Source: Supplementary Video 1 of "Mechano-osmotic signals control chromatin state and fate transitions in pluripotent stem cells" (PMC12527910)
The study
The authors ask how the shape, volume and mechanics of the nucleus relate to growth factor signals and changes of cell fate, using human embryos, blastoids and cultured human induced pluripotent stem (hiPS) cells.

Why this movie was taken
It follows a "2D gastruloid", an hiPS cell colony on a Matrigel-coated micropattern 600 µm across, after differentiation is induced by removing ROCK inhibitor and adding BMP4. Two endogenously tagged reporter lines were mixed so that single nuclei can be told apart: LaminB1-RFP (magenta, nuclear lamina) and Sox2-GFP (yellow, the transcription factor SOX2, a pluripotency marker). Each line carries one of the two tags. Panels, left to right: merge, LaminB1-RFP alone, Sox2-GFP alone (both in grey). Spinning disc confocal, 20× air objective, one frame per hour; printed clock 0 to 48 h after induction. Scale bar 100 µm.

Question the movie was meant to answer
What happens, if anything, to the colony, its nuclei and the Sox2 signal over the 48 h after induction, when, and where in the colony?

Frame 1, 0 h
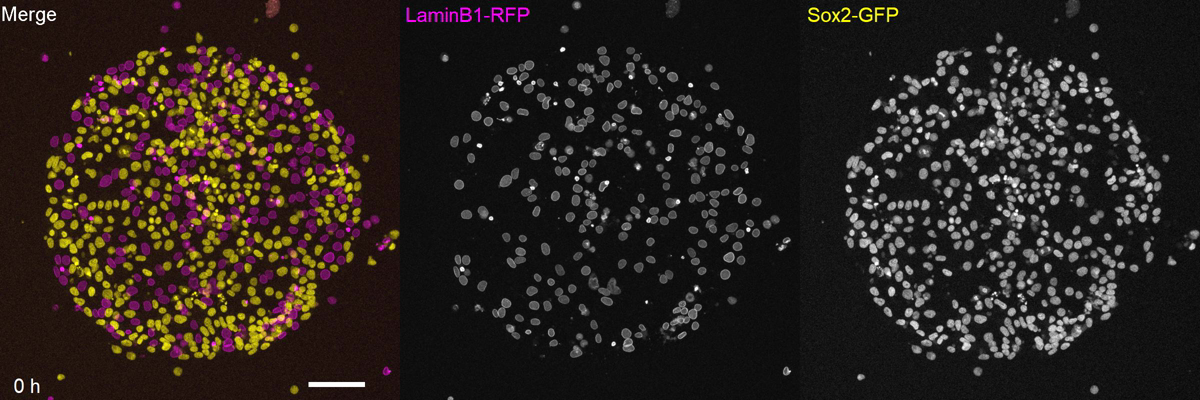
The colony is a disc of human pluripotent stem cells confined to an adhesive island, mixed from two lines so that neighbouring nuclei can be told apart. One line outlines its nuclei with LaminB1, a protein of the lamina that lines the nuclear envelope. The other reports SOX2, which helps hold cells pluripotent. SOX2 can therefore be read only in its own line, and a LaminB1 nucleus without GFP has not lost SOX2.

In other micropatterned colonies, BMP4 acts most strongly at the edge, where receptors are accessible and secreted inhibitors such as NOGGIN are scarce. WNT and NODAL then relay the signal inward, giving concentric fates, and ROCK inhibitor withdrawal restores actomyosin contractility. The experiment asks whether nuclear size, packing and SOX2 change along this pattern.

At induction the colony still looks uniformly pluripotent: SOX2 fills the reporter-line nuclei from centre to margin, with no radial pattern. The cells form a loose, mostly single layer of smooth oval nuclei with gaps between them, crowded only in patches such as one stretch of the margin. They are cycling, since a few show SOX2-GFP on condensed mitotic chromosomes, while small bright fragments are probably dying cells left from plating.

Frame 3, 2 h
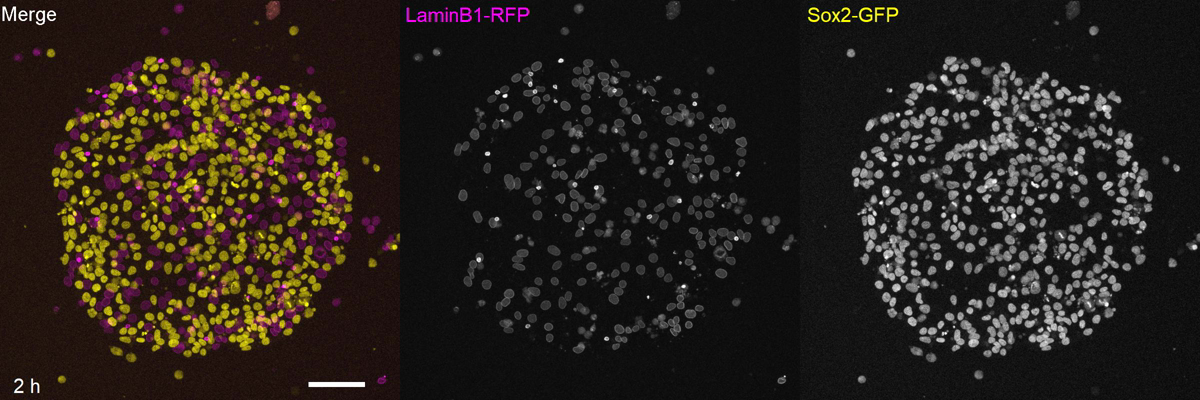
The colony is pulling itself together: its margin retreats slightly inward, by roughly 20–25 µm along the upper and side edges and only about 5 µm along the lower one, while isolated cells outside stay nearly in place, so this is not stage drift. Restored myosin activity after ROCK inhibitor withdrawal is the likely cause, because contractile cells joined by E-cadherin would pull on one another and tighten a loosely spread sheet. The cells also shift neighbours and fill some gaps, and more LaminB1 nuclei partly overlap SOX2 nuclei, suggesting local crowding or stacking. Division could add to the density, since a few nuclei show compact metaphase plates, but two hours is too short for it to explain the retreating edge.

SOX2 remains high from centre to margin, so BMP4 has not yet produced a visible fate pattern. In other colonies SMAD4 reporters first respond to BMP4 uniformly and become confined to the edge only by about 12 h (PMC6398983). LaminB1 drops by about 30% across the whole colony in the first hour and then holds nearly level, while its outlines stay sharp and SOX2 hardly changes. Such a one-step fall fits an imaging effect, perhaps fast initial bleaching of the tag, better than focus or gradual lamina loss.

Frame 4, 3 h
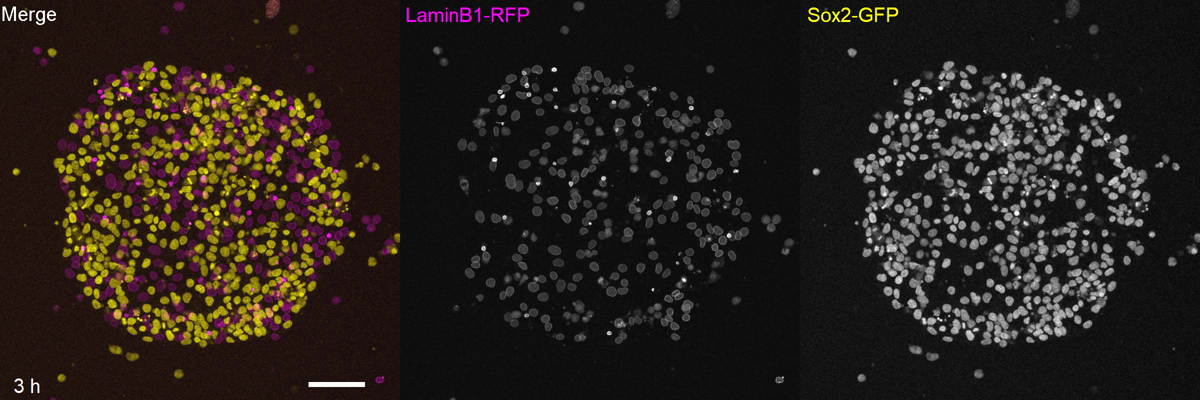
The colony keeps contracting, and the tightening is most obvious at its rim. The margin retreats about another 15 µm at two opposite sides but hardly moves on a third, while isolated cells just outside stay put. The cells behind the retreating edge pile into a denser band with more overlapping nuclei, whereas the interior still has open gaps. This fits contractile cells at the free edge drawing inward, since only substrate adhesion resists them there, while interior cells are pulled from all sides. Myosin activity itself is not visible here.

Division continues in parallel. The metaphase plates seen an hour ago in the interior are gone and a new one has appeared in another cell, as expected if mitosis is completed within about an hour. Such scattered divisions add few cells, so the band reflects mainly movement.

SOX2 stays high in the crowded rim and in the interior, so compaction precedes any visible loss of pluripotency.

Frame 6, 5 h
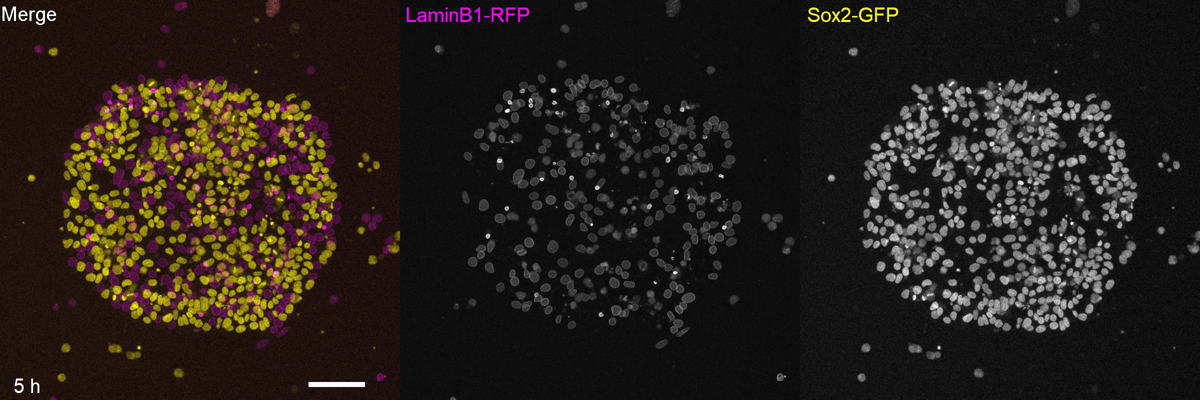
The colony keeps contracting, and its inward pull now reaches well behind the rim. It loses roughly 15% of its footprint, with the margin retreating about 20–25 µm along two opposite sides and less on the other two, mostly in the second hour. Isolated cells outside stay put. Much of the open zone inside the crowded rim fills with nuclei, although gaps persist elsewhere in the interior. This fits force passing through cell-cell junctions into the sheet, probably by actomyosin tension.

A few LaminB1-line cells trail behind the retreating edge with elongated nuclei, suggesting that they hold the substrate more firmly or are weakly coupled to their neighbours.

New metaphase plates in several reporter-line cells show that division continues under crowding, but contraction explains the shrinking outline. SOX2 stays high from rim to centre, so five hours after induction there is still no radial fate pattern in this reporter. A stable, tagged protein could lag behind any change in transcription.

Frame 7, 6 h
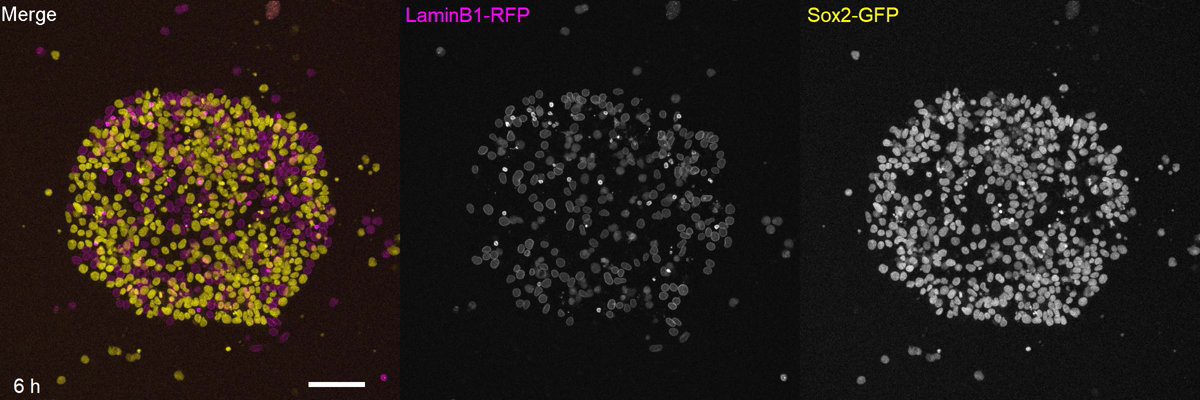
The colony keeps contracting and its outline becomes smoother but flatter. It loses roughly another 12% of its footprint, with the margin retreating about 25–30 µm along the whole upper side and 8–14 µm elsewhere, while most isolated cells outside stay put. A shoulder in the outline on that side is drawn in and smoothed, as expected if tension along the edge and across junctions pulls protruding parts inward, but the pull is uneven, so the disc becomes slightly more oval. At about 475 by 415 µm, the colony is now well inside its nominal 600 µm island, so its edge is probably set by cell-cell tension against adhesion rather than by the pattern's border.

Nuclei crowd and overlap more behind the retreating edge, but interior gaps persist, and a few LaminB1-line cells still trail outside. The metaphase plates seen an hour ago have gone, consistent with completed mitoses, and few clear new ones are visible.

SOX2 stays high from rim to centre, so the colony changes shape before this reporter shows any fate pattern.

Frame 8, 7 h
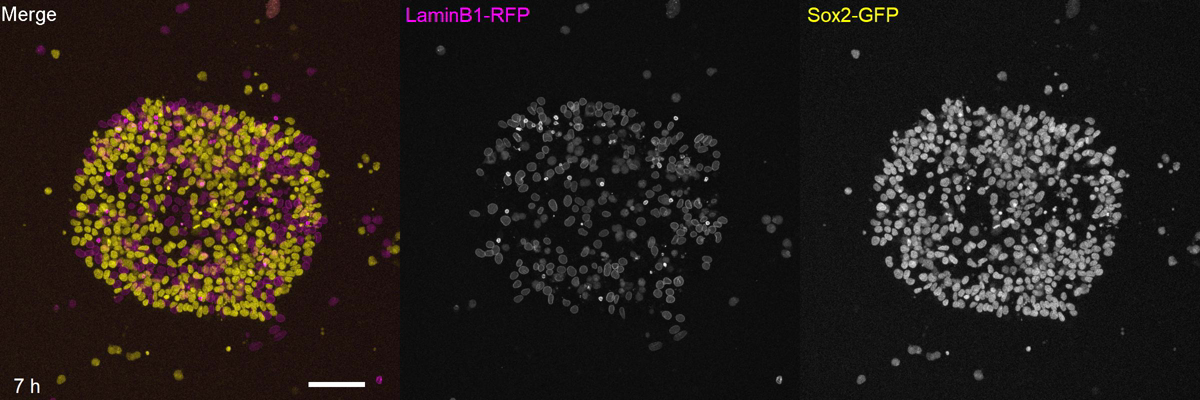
The colony is still contracting, with no sign of slowing. It loses roughly another 10% of its footprint, with the upper margin moving in by about 15 µm and the others by around 10 µm, while isolated cells outside hold their positions. The lower corner lags where a few LaminB1-line cells still trail outside. They may be anchoring the edge there, or may simply be too weakly coupled to follow.

Nuclei draw closer and overlap more behind the upper margin and along one flank, where LaminB1-line cells gather into a tighter group. The centre keeps open spaces, so the sheet is thickening first at its periphery. Cells there are probably becoming taller or stacking as their spread area falls, though this view cannot separate the two.

A fresh metaphase plate in the interior shows that division continues. SOX2 stays high from margin to centre, so crowding at the rim has not yet altered this reporter.

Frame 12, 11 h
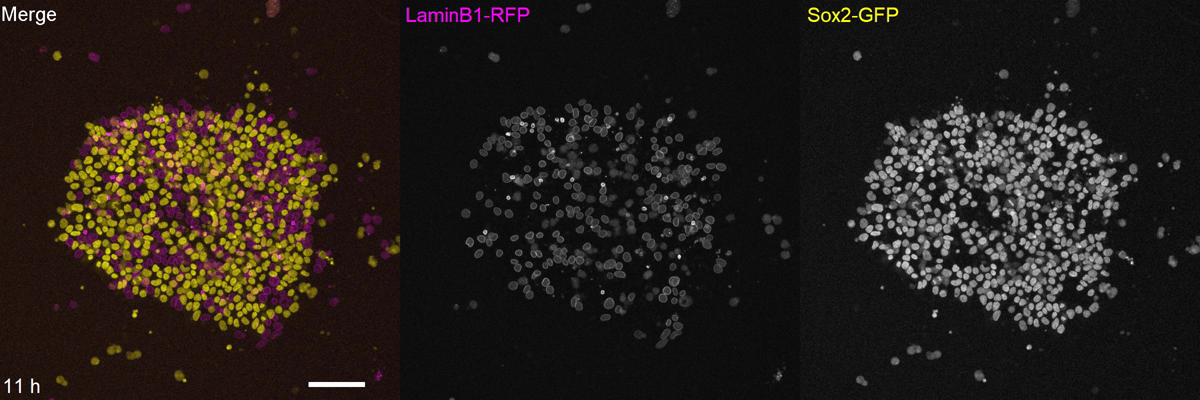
The colony stops contracting and begins to spread again. It shrinks slightly for one more hour, reaching at about 8 h its smallest footprint, roughly 45% below the starting one, and then regains about 15% by 11 h. The left flank and lower corner have moved out by roughly 15–25 µm, the upper margin hardly at all, and the smooth outline has become angular. The lower edge has nearly caught up with the trailing LaminB1-line cells, while isolated cells outside stay put.

The central gaps fill with nuclei even as the footprint grows, so the packed rim and sparse centre give way to more even spacing. Cells are probably relaxing from peak tension, with edge cells crawling onto free matrix and others moving inward. Scattered mitotic figures show that division contributes, but cells are also lost: at the right margin a reporter-line cell breaks into bright fragments from 10 h, as a dying cell would. A direct effect of BMP4 on spreading is possible but untested here.

SOX2 remains high from margin to centre, so the mechanical reversal also precedes any visible fate pattern.

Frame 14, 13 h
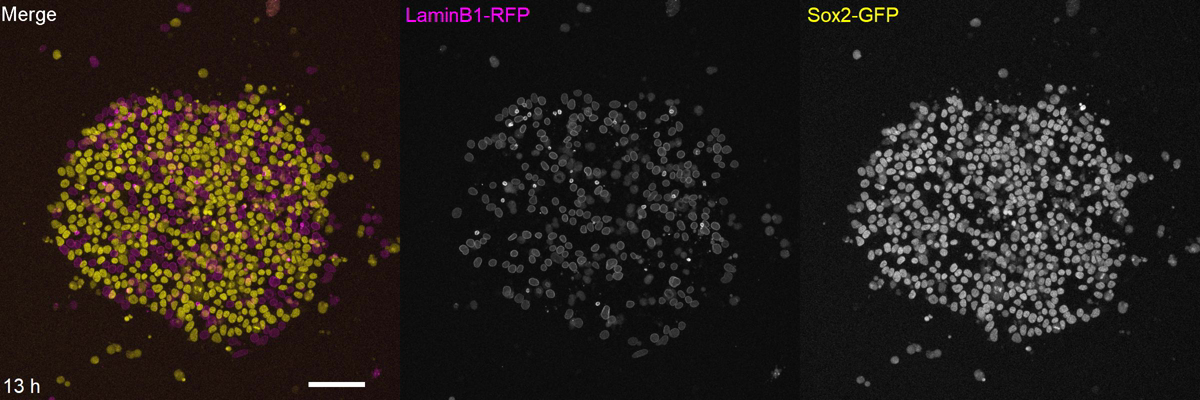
The colony keeps spreading and rounds out again, as edge cells advance onto free matrix. Its footprint grows by roughly 15%: the upper margin, which lagged earlier, moves out about 15–30 µm, the straight lower-left flank bulges outward by 25–35 µm, and the right margin follows by about 25 µm. The lower corner, already the furthest extended, moves little. The advancing upper edge comes up against cells that had stood just outside it, while more distant cells mostly hold still.

Inside, the remaining central gaps shrink and nuclei become more evenly spaced despite the larger area. Cells are probably exchanging neighbours as tension relaxes. Division also contributes: a reporter-line cell separates its chromosomes at 12 h and another mitotic figure appears near the lower flank at 13 h. Small bright fragments near the centre may be dying cells.

SOX2 stays high from centre to margin. A few outermost nuclei look larger and fainter, perhaps because spreading cells flatten them, but they do not yet form a ring of SOX2 loss.

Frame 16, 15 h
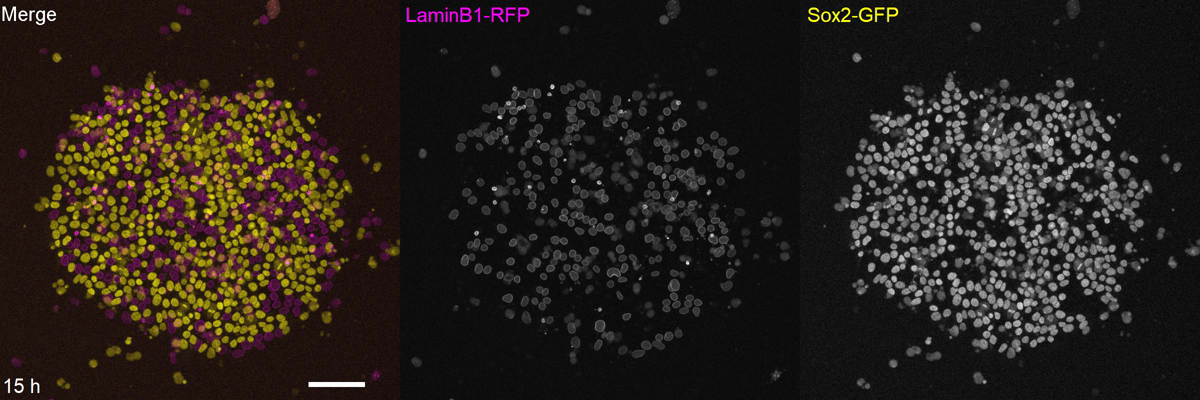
The colony keeps spreading, now on nearly all sides, as edge cells advance onto free matrix. The upper and right margins move out by about 15–25 µm, and the lower-left flank fills in, so the outline becomes rounder, roughly 530 by 490 µm. That is still short of the nominal 600 µm island. Behind the left margin, nuclei sit farther apart and small gaps open between them, while the centre stays more crowded. Outward crawling at the rim therefore seems to draw the sheet out there, rather than crowding alone pushing it.

Division feeds this growth: at 14 h several reporter-line cells near the left and upper-left rim are in metaphase or separating their chromosomes. By 15 h those figures are gone and a few others have appeared. This may be chance clustering rather than a rim-specific response.

SOX2 stays high up to the margin. The dark patches in its signal near the lower right hold LaminB1-line nuclei, so they are not SOX2 loss, and no fate ring is visible yet.

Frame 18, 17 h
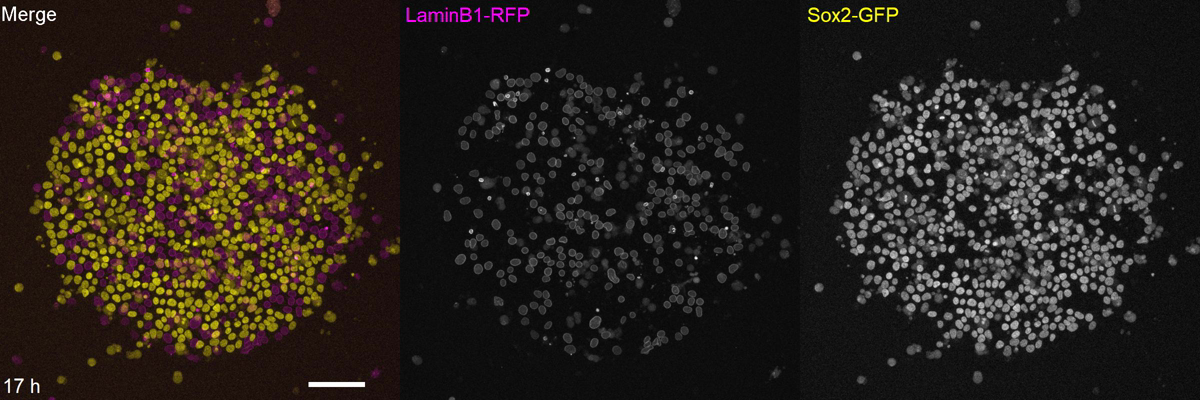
The colony keeps spreading and is nearing the nominal width of its island, now roughly 570 by 510 µm. The left, right and upper margins advance by about 15–25 µm, while the lower margin hardly moves. The upper edge goes forward as two lobes with a lagging notch between them, which suggests that groups of edge cells crawl at different speeds rather than uniform internal pressure pushing the rim.

The colony also takes in neighbours. At the upper left its edge reaches a nearly stationary LaminB1-line cell, whereas on the left an isolated LaminB1-line cell migrates several tens of micrometres to meet the margin.

Division continues: reporter-line metaphase plates and separating chromosomes appear well inside the colony, and seem more numerous at 17 h, which weakens the idea of a rim-specific burst. Nuclei overlap in the upper interior, so spreading has not fully relieved stacking.

SOX2 stays high to the margin; scattered fainter, blurred nuclei probably lie out of focus and form no ring.

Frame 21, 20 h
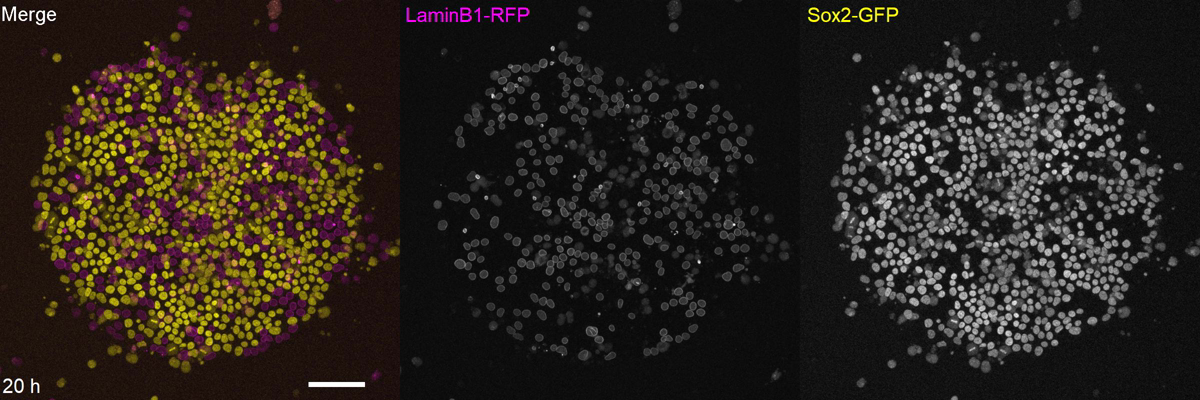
The colony's spreading is slowing as its width approaches that of the island, and most remaining advance is at the upper side and the lower-left flank. The left and right margins barely move at roughly 580 µm across, probably because edge cells there are running out of adhesive matrix. The upper margin, which still had room, gains roughly 15–30 µm. LaminB1-line cells lead one upper lobe, and nuclei partly fill the notch beside it, so the outline becomes rounder.

Division continues beneath this near-fixed outline. Reporter-line metaphase plates appear in different interior and rim cells each hour, so new cells will increasingly have to pack inward or upward rather than extend the edge. Nuclei already overlap in the upper centre, while rim nuclei are spaced more openly.

SOX2 remains high through most of the colony, but rim cells now begin to fall behind. Reporter-line nuclei in the outermost 15–45 µm are about 15% dimmer than interior ones, whereas LaminB1 nuclei in the same band are as bright as those inside and the dim nuclei are no blurrier. Flattening or focus alone therefore explains this poorly, and it is probably the first, still mild, SOX2 decline. In other gastruloids the BMP response is already confined to the edge by about 12 h (PMC6398983), so a stable protein fading there some hours later would fit.

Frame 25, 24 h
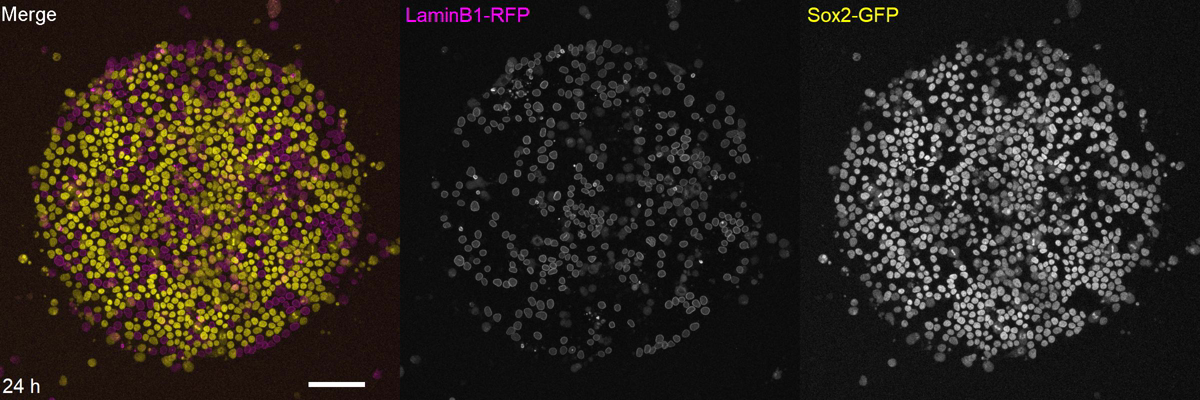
The colony completes its spreading and fills its island. The upper notch closes as cells of both lines occupy it, advancing about 40 µm there, while the sides, already near 580–590 µm, and the lower edge barely move. The result is an almost circular disc, so its outline is now probably set by the adhesive border, as it was not at 6 h, when it lay well inside.

Division continues within this fixed area. Reporter-line metaphase plates and separating chromosomes appear each hour, many in the upper-left interior at 22–23 h. By 24 h nuclei there sit closer together and many look smaller, which fits daughter cells sharing limited space, though recent division and compression cannot be separated here. Small bright fragments in the same area may be dying cells.

SOX2 stays high across the interior but keeps falling at the rim, so a faint ring of loss is now present all around the margin. Reporter-line nuclei in the outermost 15–45 µm are about a quarter dimmer than interior ones, and the outermost 20 µm almost 40%, whereas LaminB1 nuclei there are only some 10–15% dimmer. The ring is uneven, deepest at the lower left and the top, and single bright nuclei still sit among faint ones. Flattening may contribute, but a day after induction real SOX2 decline at the edge is the likelier main cause.

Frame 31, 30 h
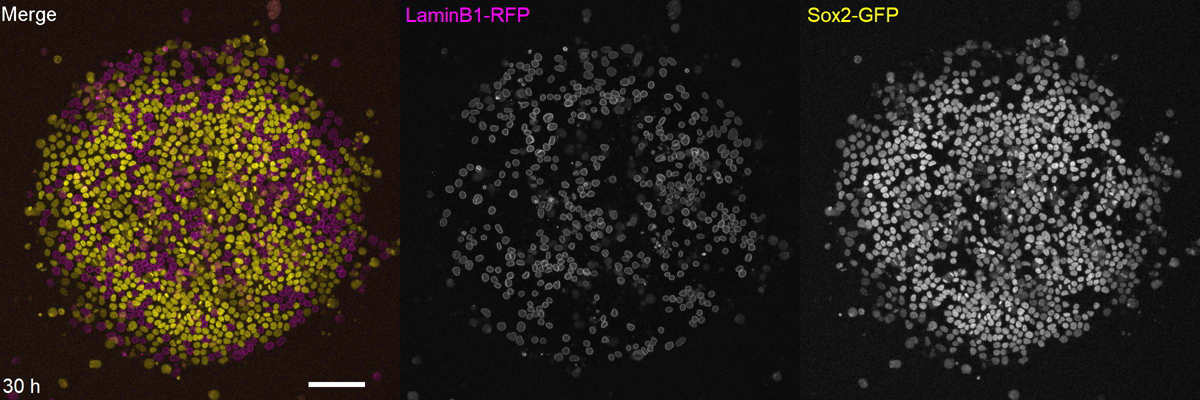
The colony's radial pattern is now plain to see: rim cells continue losing SOX2 while interior cells keep it, so the faint ring of a day after induction becomes a conspicuous one. SOX2 in the outermost 15–45 µm falls steadily from about three quarters of the interior level to about half, while LaminB1 there stays near 85–90%. The ring is uneven, mostly 40–60 µm wide and broadest at the top. LaminB1 outlines in it stay sharp, so focus alone is an unlikely cause. The likely driver is edge-restricted BMP signalling repressing SOX2, with existing protein fading slowly; in other gastruloids the edge becomes amnion-like (PMC9106331).

Nuclei change along the same radius, but mainly inside. LaminB1 outlines in the interior shrink by roughly a fifth to a third in area over these hours, and interior SOX2 nuclei also shrink, whereas rim nuclei keep about their earlier size. Rim nuclei therefore look larger chiefly because interior ones become smaller. Just inside the upper rim they are especially packed, and the upper-right margin draws in slightly while most of the outline holds. Division within a fixed area, seen as continuing mitotic figures, and some inward movement probably cause this crowding. Interior shrinkage and rim SOX2 loss thus coincide, but which influences the other is unresolved.

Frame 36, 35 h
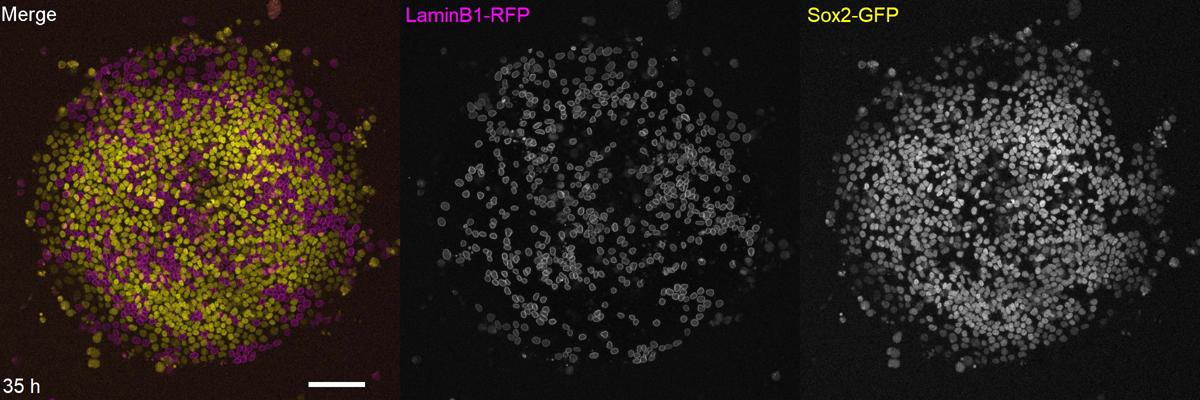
Rim cells continue to lose SOX2, and the boundary with the SOX2-high interior sharpens and moves inward. The dim ring deepens over these hours. It is widest along the upper side, where bright nuclei now begin roughly 20–30 µm farther in, and also becomes clearer at the lower left. Sharply outlined LaminB1 nuclei still occupy the ring while the outer margin stays put, so the rim has not emptied. Interior SOX2 also dims slightly, perhaps through bleaching or focus, but the rim falls further.

The interior packs tighter, especially inside the upper-right rim, where nuclei become smaller and overlap more. Inward displacement of SOX2-high cells and repression of SOX2 at the rim could both shift the boundary. Ongoing divisions, seen as scattered mitotic figures, add to the crowding.

The dim central patch holds blurred nuclei of both lines, so stacking out of focus is likelier there than a second zone of SOX2 loss.

